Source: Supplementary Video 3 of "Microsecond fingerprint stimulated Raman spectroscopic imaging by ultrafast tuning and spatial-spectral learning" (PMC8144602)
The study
The authors build a fast, label-free stimulated Raman scattering (SRS) microscope that records a vibrational spectrum at every pixel, use a neural network trained on fixed cells to denoise the images, and computationally split the spectra into maps of separate biomolecules. They test it on cultured cells, brain tissue and bacteria.

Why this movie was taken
It is part of the live-cell test on Mia PaCa-2 human pancreatic cancer cells. No dye or fluorescent protein is used. Blue is the computed protein map (amide I band, near 1650 cm-1), after denoising and unmixing against reference spectra of protein, fatty acid and cholesterol; brighter means more signal assigned to protein. Companion movies map fatty acid and cholesterol. Single panel; one spectral stack every 1.8 s; printed clock 0.0 to 171.0 s. No treatment is mentioned for this movie. No scale bar; the paper gives a 200 x 200 µm field for its Mia PaCa-2 stacks, but whether this movie is cropped is not stated.

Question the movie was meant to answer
How is the protein signal distributed in living cells, and does it change over about three minutes?

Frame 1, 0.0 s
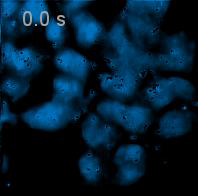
These Mia PaCa-2 cells, a human pancreatic cancer line, are seen through their own chemistry. The amide I band comes mainly from the C=O stretch of the peptide backbone, so the map pools enzymes, cytoskeleton, ribosomes and chromatin proteins alike and follows total protein mass in the focal volume. In non-dividing primary cells, measured protein half-lives run from about 10 to over 1000 hours (PMC5814408). Within three minutes, any change should come mostly from organelle transport, shape change, focus drift or the way the spectra are unmixed.

At the start, the cells form a loose, mostly contiguous patch beside bare substrate. They are a mix of rounded and elongated bodies of different sizes, in keeping with a line described as polymorphic (PMC4756684). Protein fills each body fairly continuously and fades toward the edges, where the cells probably thin. Brightness differs between neighbours, perhaps because of thickness or focal height as much as protein concentration. No nuclear boundary is distinct, though denoising may smooth it away.

Clusters of small dark points interrupt the protein in many cells. They are very probably lipid droplets: the companion fatty acid map is several-fold brighter at these points than elsewhere in the cells, and the cholesterol map is often bright there too. The plain 1650 cm-1 signal is also bright at them, because lipid C=C bonds overlap amide I. A point therefore looks dark because unmixing assigns its signal to lipid, which may exaggerate the gap.

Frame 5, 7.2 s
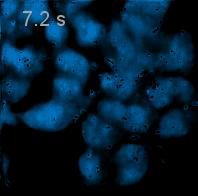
The cells keep their protein in place over these seven seconds, with each body holding its position and roughly its brightness, as expected for a bulk pool that turns over far more slowly. In the upper-left cell the protein-poor points change pattern slightly, yet the lipid droplets they mark stay put in the plain 1650 cm-1 signal. The points locate droplets, but how dark each looks depends on how much of its signal is assigned to lipid, so flicker alone is not movement. Neighbouring maps also appear to share about nine seconds of signal, which makes brief persistence weak evidence.

In the cell beside it, the upper one of a stacked pair, a point appears deeper in the body by 3.6 s, and a bright droplet appears there in the 1650 cm-1 signal too. It may have moved in or risen into focus. The point lost at the far margin still has its droplet.

The long central body seems to develop a dim cleft by 7.2 s, but the 1650 cm-1 signal shows no clear counterpart. The curved cell's notch is already present at 0.0 s. Neither suggests division or contraction.

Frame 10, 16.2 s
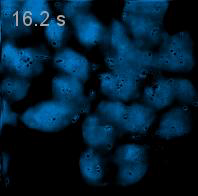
The cells keep their bulk protein in place for another nine seconds, and most of their lipid droplets stay where they were. The upper-left cell's protein-poor points seem to regroup, but droplets that can be followed there in the plain 1650 cm-1 signal move only one or two hundredths of a cell width in nine seconds. They are probably held in crowded cytoplasm or by organelle contacts. A short row becomes clear in this cell's thin extension from about 9 s, and the fatty acid map shows it as a row of lipid.

In the upper cell of the stacked pair, a single point gives way to a short bar by 12.6 s. The 1650 cm-1 signal also lengthens there, so two droplets have probably come side by side; fusion is not resolved. The droplet deeper in this cell remains visible and drifts slightly farther from the bar. The small cell above shows a point at its tip by 10.8 s, where a droplet had been present from the start.

The lowest pair's dim cleft sharpens, but the 1650 cm-1 band between its lobes is unchanged, so this is not progress toward division.

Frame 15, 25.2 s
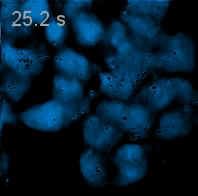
The cells still hold their bulk protein in place, and their lipid droplets mostly hold theirs. In the upper-left cell, the compact cluster of protein-poor points seems to loosen into an arc by 23.4 s and a row by 25.2 s, but the droplets themselves keep their positions in the plain 1650 cm-1 signal. What changes is how much of each droplet's signal is assigned to protein, so this is not export or stirring. The row of droplets in the thin extension also stays.

In the upper cell of the stacked pair, the bar shrinks to a point from 18 s and lengthens again by 25.2 s. The 1650 cm-1 signal shows two close spots there by 25.2 s, which argues against fusion. The deeper droplet fades from its earlier place while a weak spot appears nearer the lower margin; it could have moved there, but the spots are too faint to join into one path.

A protein-poor gap seems to open beside the central cell by about 21.6 s, yet the 1650 cm-1 signal there stays level, so edge retraction is not supported. The lowest pair remains joined.

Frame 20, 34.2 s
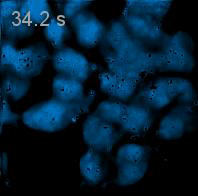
The cells keep their bulk protein in place, and the pattern of protein-poor points changes more than the droplets do. In the upper-left cell the row seems to fold back into a rounder cluster by about 30.6 s, while the droplets that can be followed remain at the same sites. In the far-right upper cell a single bar gives way to scattered points from 30.6 s. The 1650 cm-1 signal shows several separate droplets there from the start, two of them close neighbours that account for the bar. These are therefore distinct droplets, not one fused body breaking up.

The row in the upper-left cell's extension is reduced to little more than one point by 34.2 s. Spots remain there in the fatty acid map but are weaker, so some droplets may have left focus while others are simply less visible against protein.

Two denser lobes in the upper central group blend into their surroundings. With the rest of the field steady, a real transfer of protein within seconds is unlikely; uncertain unmixing, perhaps with a little local shape change, explains it better.

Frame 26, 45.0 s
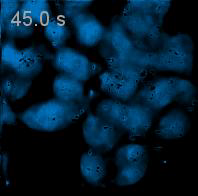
The cells keep their bulk protein in place, and droplets that seem to gather or vanish have stayed put. In the central cell, scattered protein-poor points give way to a tight central group from about 39.6 s. A compact group of three or four droplets has been in that place since the start in the plain 1650 cm-1 signal, so they have become darker against protein rather than been drawn together by motors. The lower cell of the stacked pair loses its points between 41.4 and 45.0 s, yet both its droplets remain bright at 1650 cm-1 and in the fatty acid map. They have not left the cell or the focal plane; their contrast in the protein map has dropped.

The lowest pair shows two denser patches inside one dim, nearly continuous outline. The 1650 cm-1 signal shows two brighter regions with a steady dim band between them. Two abutting cells, a binucleate cell or closely joined daughters would all fit, and the lobes do not separate.

A dense lobe re-emerges in the upper central group by 43.2 s, so its earlier blending was not a lasting loss of protein.

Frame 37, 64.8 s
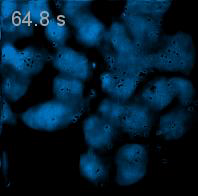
The cells still hold their bulk protein in place, while two lipid droplets come together in the cell left of the lowest pair. They sit one above the other until about 45 s, then draw into a single elongated spot by 54.0 s and remain so at 64.8 s. Their combined 1650 cm-1 signal is roughly unchanged, so one simply leaving focus is unlikely. They may have touched and turned, or coalesced; the resolution cannot decide.

In the lower cell of the stacked pair, protein-poor points return from 54.0 s and form a short row by 57.6 s. Its two droplets had been there all along, so this is recovered contrast, not entry.

The central cell shows a denser lobe at its left margin from about 57.6 s, standing out by 64.8 s. The 1650 cm-1 signal there does not rise, so protein has not accumulated. In the far-right upper cell, the two neighbouring droplets end farther apart, as expected for separate bodies drifting independently.

The lowest pair's two patches even out within a single outline from about 52 s, but the dim band between them persists at 1650 cm-1, with no progress toward separation.

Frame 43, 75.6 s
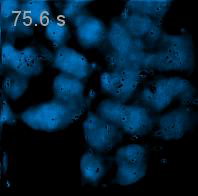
The cells keep their bulk protein in place, while the central cell's lipid droplets spread apart. Its compact inner group loosens into separate points from about 68 s, and the plain 1650 cm-1 signal shows the same droplets separating into a string by 75.6 s. This is real rearrangement, so they were held together only loosely. Stirring of the cytoplasm or short motor pulls could do it, but no single long run is seen. The dense lobe at this cell's left margin loses contrast with little change in the 1650 cm-1 signal.

A larger protein-poor pocket in the curved cell persists through the interval. The fatty acid and cholesterol maps and the 1650 cm-1 signal are all bright in it, so it is probably a tight cluster of lipid droplets; a watery vacuole would not give that signal. The notch on this cell's lower side remains at 1650 cm-1 even as the protein map briefly fills it.

The upper central group appears to open a gap from about 70 s, but the 1650 cm-1 signal there stays level. The lowest pair remains joined.

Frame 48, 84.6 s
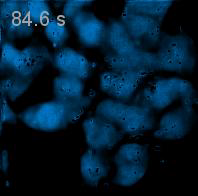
The cells keep most of their protein in place, but the central cell begins to part from the group above it. From about 75 s the thin protein bridge between them dims in both the protein map and the plain 1650 cm-1 signal, so this is a real change at the cell margins. Withdrawal of thin edges is a likely cause; small local height changes could contribute.

Inside the central cell, the inner droplets finish separating: the last short bar breaks into points by about 79 s, and the 1650 cm-1 signal shows a spaced string of droplets by 84.6 s. Points that become visible in the left lobe are not arrivals, because a dense droplet cluster has been there from the start in the fatty acid map. The upper-left cell's droplets keep their places, so spreading is not a general response.

The curved cell's lipid-rich pocket turns ragged in outline, as fits grouped droplets. The long central body looks continuous, as it has throughout at 1650 cm-1, and the lens-shaped cell keeps a dense rounded region that could be its nucleus or thickest part. The lowest pair stays joined.

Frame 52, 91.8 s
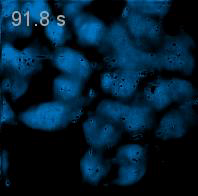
The cells keep most of their protein in place, while the gap between the central cell and the group above continues to widen. The bridge of thin protein dims further by 91.8 s in the protein map and at 1650 cm-1, and the central cell's left margin begins to weaken too. Both fit thin edges drawing in, while the neighbouring lens-shaped cell does not change.

The upper-left cell's tight cluster of protein-poor points seems to open by 88.2 s, but its droplets remain at the same sites at 1650 cm-1. The faint band reaching toward the neighbouring cell is not newly extended: a row of lipid droplets has marked it since early in the recording. Nor does the lower margin clearly retract.

The central cell's left lobe becomes dense again at 91.8 s with fewer visible points, although its droplets are still there. The curved cell's lipid-rich pocket regains a compact core from 90.0 s. The lens-shaped cell's dense region evens out in the protein map, but its 1650 cm-1 signal is unchanged, so it may still be a nucleus or simply thick cytoplasm. The lowest pair's halves stay joined.

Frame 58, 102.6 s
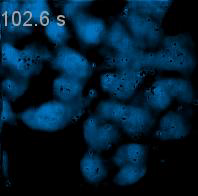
The cells are no longer wholly static: the dense round cell beside the small cell above is shifting its protein sideways. Its flank facing away from the small cell is about one and a half times as bright by 100 s as at the start, while the opposite flank has dimmed. The plain 1650 cm-1 signal changes the same way. One side gaining as the other loses fits the cell body rolling, sliding or reshaping better than a focus shift or new protein.

The curved cell's protein-poor pocket turns ragged at 93.6 s, regains a compact core by 97.2 s, then shrinks to a slit by 102.6 s. Its lipid signal stays strong throughout, so grouped droplets remain there; neither infolding of the margin nor emptying is shown.

The gap above the central cell stays open. The lower cell of the stacked pair gains points from about 97 s, again at the sites of its two resident droplets, one of which has also brightened.

The lowest pair's cleft now crosses most of its width in the protein map, but the dim band at 1650 cm-1 is no deeper than before, so division is not progressing.

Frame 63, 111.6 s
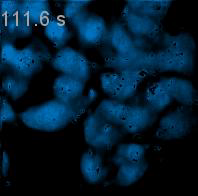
The cells keep changing shape at a few edges while their bulk protein stays in place elsewhere. The dense round cell continues to gain protein on one flank, and the upper-left cell's shoulder, on the side facing the small cell above, is now clearly brighter than at the start. Both gains are also seen, less strongly, in the 1650 cm-1 signal. Slow spreading or shifting of cell bodies could cause them; synthesis is far too slow. The protein in the gap above the central cell has fallen to about half its early level, so this opening has lasted.

The upper-left cell's band of protein-poor points seems to break into smaller points by about 108 s, but its droplets have not moved appreciably. Its extension fades in the protein map while lipid still marks it, so retraction is not shown.

The curved cell's pocket shrinks further by 106.2 s and returns by 109.8 s as a branched gap. Its bright lipid signal never disappears, so droplets have neither left nor formed. The lowest pair's cleft largely closes by 111.6 s without a matching change at 1650 cm-1.

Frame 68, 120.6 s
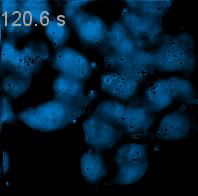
The cells continue their slow changes at the edges, while fast changes in the points remain mostly changes in contrast. The small cell above begins to brighten along its right flank in the 1650 cm-1 signal as well as in the protein map, following the same direction as the dense round cell beside it. The two bodies may be shifting together, although nothing here reports the force.

The upper-left cell's protein-poor points seem to gather from about 117 s into a tight group by 120.6 s. Its droplets hold their sites, so loose regrouping is not supported. The row in its thin extension is visible again from 115.2 s, where lipid has been present throughout.

The stacked pair's lower cell steadily loses its points, leaving about one by 120.6 s, yet both droplets remain bright at 1650 cm-1. The curved cell's pocket breaks into smaller points near its margin, as fits a droplet cluster.

Below the central cell, the rounded body stands out by 117 s with a dim seam against its elongated neighbour. Both bodies were already distinct at 1650 cm-1, so they are probably two abutting cells.

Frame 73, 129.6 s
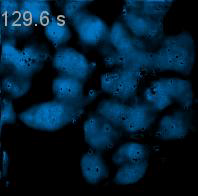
The cells keep most of their protein in place, while the dense round cell goes on shifting its mass toward one flank, which is now close to twice its starting brightness. The gap above the central cell stays open, so that parting has lasted more than half a minute.

The curved cell's protein-poor pocket re-forms. Scattered points give way to a larger gap at the margin by 122.4 s, and from 124.2 s to a compact core with dense protein on its outer side. The fatty acid, cholesterol and 1650 cm-1 signals stay high there, so the same lipid-rich cluster is probably being divided differently between the maps. A simple vacuole is unlikely.

In the cell left of the lowest pair, one point becomes a short bar at about 124 s and two points by 127.8 s. Both sites have held a droplet throughout, so nothing has split or entered; the left one has regained contrast. The stacked pair's lower cell regains its two points by 127.8 s in the same way.

The lowest pair's cleft deepens again from 124.2 s, but the 1650 cm-1 band between its lobes does not, and the halves do not move apart.

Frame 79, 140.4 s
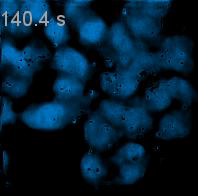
The cells keep most of their protein in place, while the central cell's left margin has thinned. Protein along that margin has fallen below its early level, and the plain 1650 cm-1 signal has fallen with it. Together with the open gap above, this suggests that the cell's thin edge has drawn in or left the focal plane locally.

The darker group of points in its left lobe from about 135 s does not need new droplets: a cluster has been there since the start, and the fatty acid map now claims more of the signal. In the curved cell, the pocket has a compact core at 133.2 s, then a dim, ragged recess by 140.4 s. It remains bright with lipid, so neither a folded margin nor release of a vacuole's contents is shown.

The cell left of the lowest pair keeps its two points separate; the right one is the elongated spot formed earlier by two droplets. The dense round cell's brightened flank persists.

The lowest pair's lower half narrows into a rounder lobe by 138.6 s, but the halves stay joined and the band between them is unchanged at 1650 cm-1.

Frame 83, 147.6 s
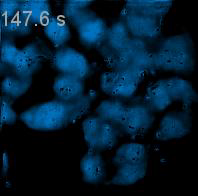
The cells keep most of their protein in place, and the apparent gains and losses of inclusions are again at fixed droplets. The stacked pair's lower cell darkens in two small groups by 144.0 s and shows a short row of points by 147.6 s. Its two main droplets have held their positions since early in the recording, and the second is now brighter than it was, so it may have risen into better focus or gained lipid signal. Entry from the margin is not seen.

In the cell left of the lowest pair, the left point fades after 144.0 s while the right one persists. The left droplet remains bright at 1650 cm-1, so it has not left the plane.

The rounded body below the central cell dims along its middle from about 142 s and looks two-lobed with a notch by 147.6 s. The 1650 cm-1 signal stays continuous there, with two droplets at its edges and no constriction, so cytokinesis, a fold or overlap is not supported. Unmixing of its weak signal is the likelier cause.

The lowest pair's cleft fills in, without any change in the underlying band.

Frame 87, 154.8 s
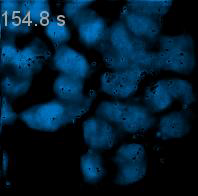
The cells keep most of their protein in place, while the upper-left cell strengthens along the side facing the small cell above. Its shoulder is brighter than at the start in both the protein map and the 1650 cm-1 signal, and the row of lipid in its thin extension has become stronger in the fatty acid map. Cytoplasm carrying droplets may be spreading into this region, or thickening within the focal plane; no droplet can be followed along the row.

The rounded body below the central cell loses its two-lobed look by 153.0 s, as expected because no notch was present in its 1650 cm-1 signal. The left point beside the lowest pair is back by 153.0 s at the site where its droplet had remained. The stacked pair's lower cell drops from a row to about two points, matching its two resident droplets.

The curved cell's pocket scatters, then partly re-forms, while its lipid cluster stays bright. That cluster has become more elongated than at the start, so droplets within it have probably rearranged slowly. The lowest pair's notch deepens again without separation.

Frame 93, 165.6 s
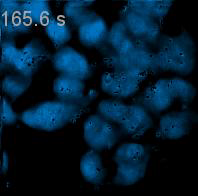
The cells continue their slow edge changes while the droplets flicker in contrast at fixed sites. The dense round cell has shifted its protein so that one flank is about twice its starting brightness and the other clearly dimmer. The small cell beside it has likewise strengthened along its right flank. Both changes are matched at 1650 cm-1 and have built up over tens of seconds, which fits cell bodies sliding, rolling or reshaping.

The stacked pair's lower cell regains protein-poor points from about 160 s, reaching a short row by 165.6 s, while the cell beneath the upper-left one loses its single point. Droplets are present at both sites in the 1650 cm-1 signal throughout, so neither formation, breakdown nor loss from focus is needed. The upper-left cell's cluster thins by 160.2 s and then regroups, again without its droplets moving appreciably.

The curved cell's ragged pocket breaks into scattered points, as fits a droplet cluster. The lens-shaped cell's dense region blends into its flank from about 160 s, although its 1650 cm-1 signal hardly changes. The lowest pair's halves stay joined.

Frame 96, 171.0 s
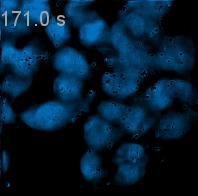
The cells end the recording with most of their protein still in place, but a few have visibly shifted. The dense round cell has moved its protein mass about a tenth of its own diameter away from the small cell's original side: its leading flank is about twice as bright as at the start, and its trailing flank is about a quarter dimmer. The small cell's right flank and the upper-left cell's shoulder have also brightened, while the central cell remains parted from the group above with a thinner left margin. The 1650 cm-1 signal agrees in each case, and the lens-shaped cell and the field as a whole stay steady, so a uniform focus drift does not explain these changes. Motile reshaping is likely; local height changes may add to it.

The cell beneath the upper-left one regains a protein-poor point by 169.2 s, and the small cell gains one from 167.4 s, both where droplets were already present. The lens-shaped cell loses a point but keeps its droplet.

The lowest pair's notch deepens without separation. Protein has been carried with shifting cells rather than made or lost.

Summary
Mia PaCa-2 cells keep a large pool of protein through their cytoplasm and probably nuclei. In non-dividing primary cells, protein half-lives run from about 10 to over 1000 hours (PMC5814408), and here the broad pattern lasts from 0.0 to 171.0 s.

A few cells shift slowly. The dense round cell beside the small cell above moves its protein about a tenth of its diameter to one side. The small cell's right flank and the upper-left cell's shoulder brighten, and the central cell parts from the group above between about 75 and 110 s. The plain 1650 cm-1 signal shows the same changes.

The small protein-poor points are very probably lipid droplets: they are bright in the fatty acid map and at 1650 cm-1. Many seem to vanish and return within seconds, but droplets in the upper-left cell and the stacked pair's lower cell stay at fixed sites. Real rearrangement is limited: the central cell's inner group spreads apart from about 68 to 85 s, and two droplets in the cell left of the lowest pair draw together by 54 s. No division was completed.

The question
Largely answered for distribution. Protein fills most cell bodies fairly continuously, fades toward probably thin margins and is interrupted by lipid droplets, with no distinct nuclear boundary. The frames at 0.0, 45.0, 91.8 and 171.0 s show this pattern persisting.

It does change locally. Compare the dense round cell and the gap above the central cell at 0.0 and 171.0 s: one flank of the round cell roughly doubles while the other dims by about a quarter, and the protein in the gap falls to about half. These gains and losses look like protein carried with moving cell edges, not synthesis.

Fast changes are less trustworthy. Clefts, notches and points often change in the protein map without a match at 1650 cm-1, and the map jumps along straight block edges that the raw signal lacks, so denoising and unmixing make much of the flicker. Neighbouring maps also appear to share about nine seconds of signal. The 1650 cm-1 signal mixes protein with lipid, and thickness cannot be separated from concentration.

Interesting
The dense round cell and the small cell shift in the same direction over tens of seconds while the lens-shaped cell stays still. They could be sliding, rolling or spreading. I am confident of the change, less so of the mechanism, and local height change may contribute. Volumetric imaging with a membrane label, with and without actomyosin drugs, would test this.

Droplets differ in mobility: those in the upper-left cell barely move, while some in the central cell drift farther and spread. Other work using volumetric tracking distinguishes confined, Brownian-like and directed droplets in live cells, with the directed motion sensitive to microtubule disruption (PMC13400741). Tethering to other organelles is a guess here. Tracking in the fatty acid or 1650 cm-1 signal with microtubule or actin drugs would test it.

The curved cell's pocket is rich in fatty acid and cholesterol signal throughout, so it is probably a droplet cluster. The lowest pair keeps two brighter regions with a steady dim band between them. It could be abutting cells, joined daughters or a binucleate cell; DNA and membrane labels would decide.

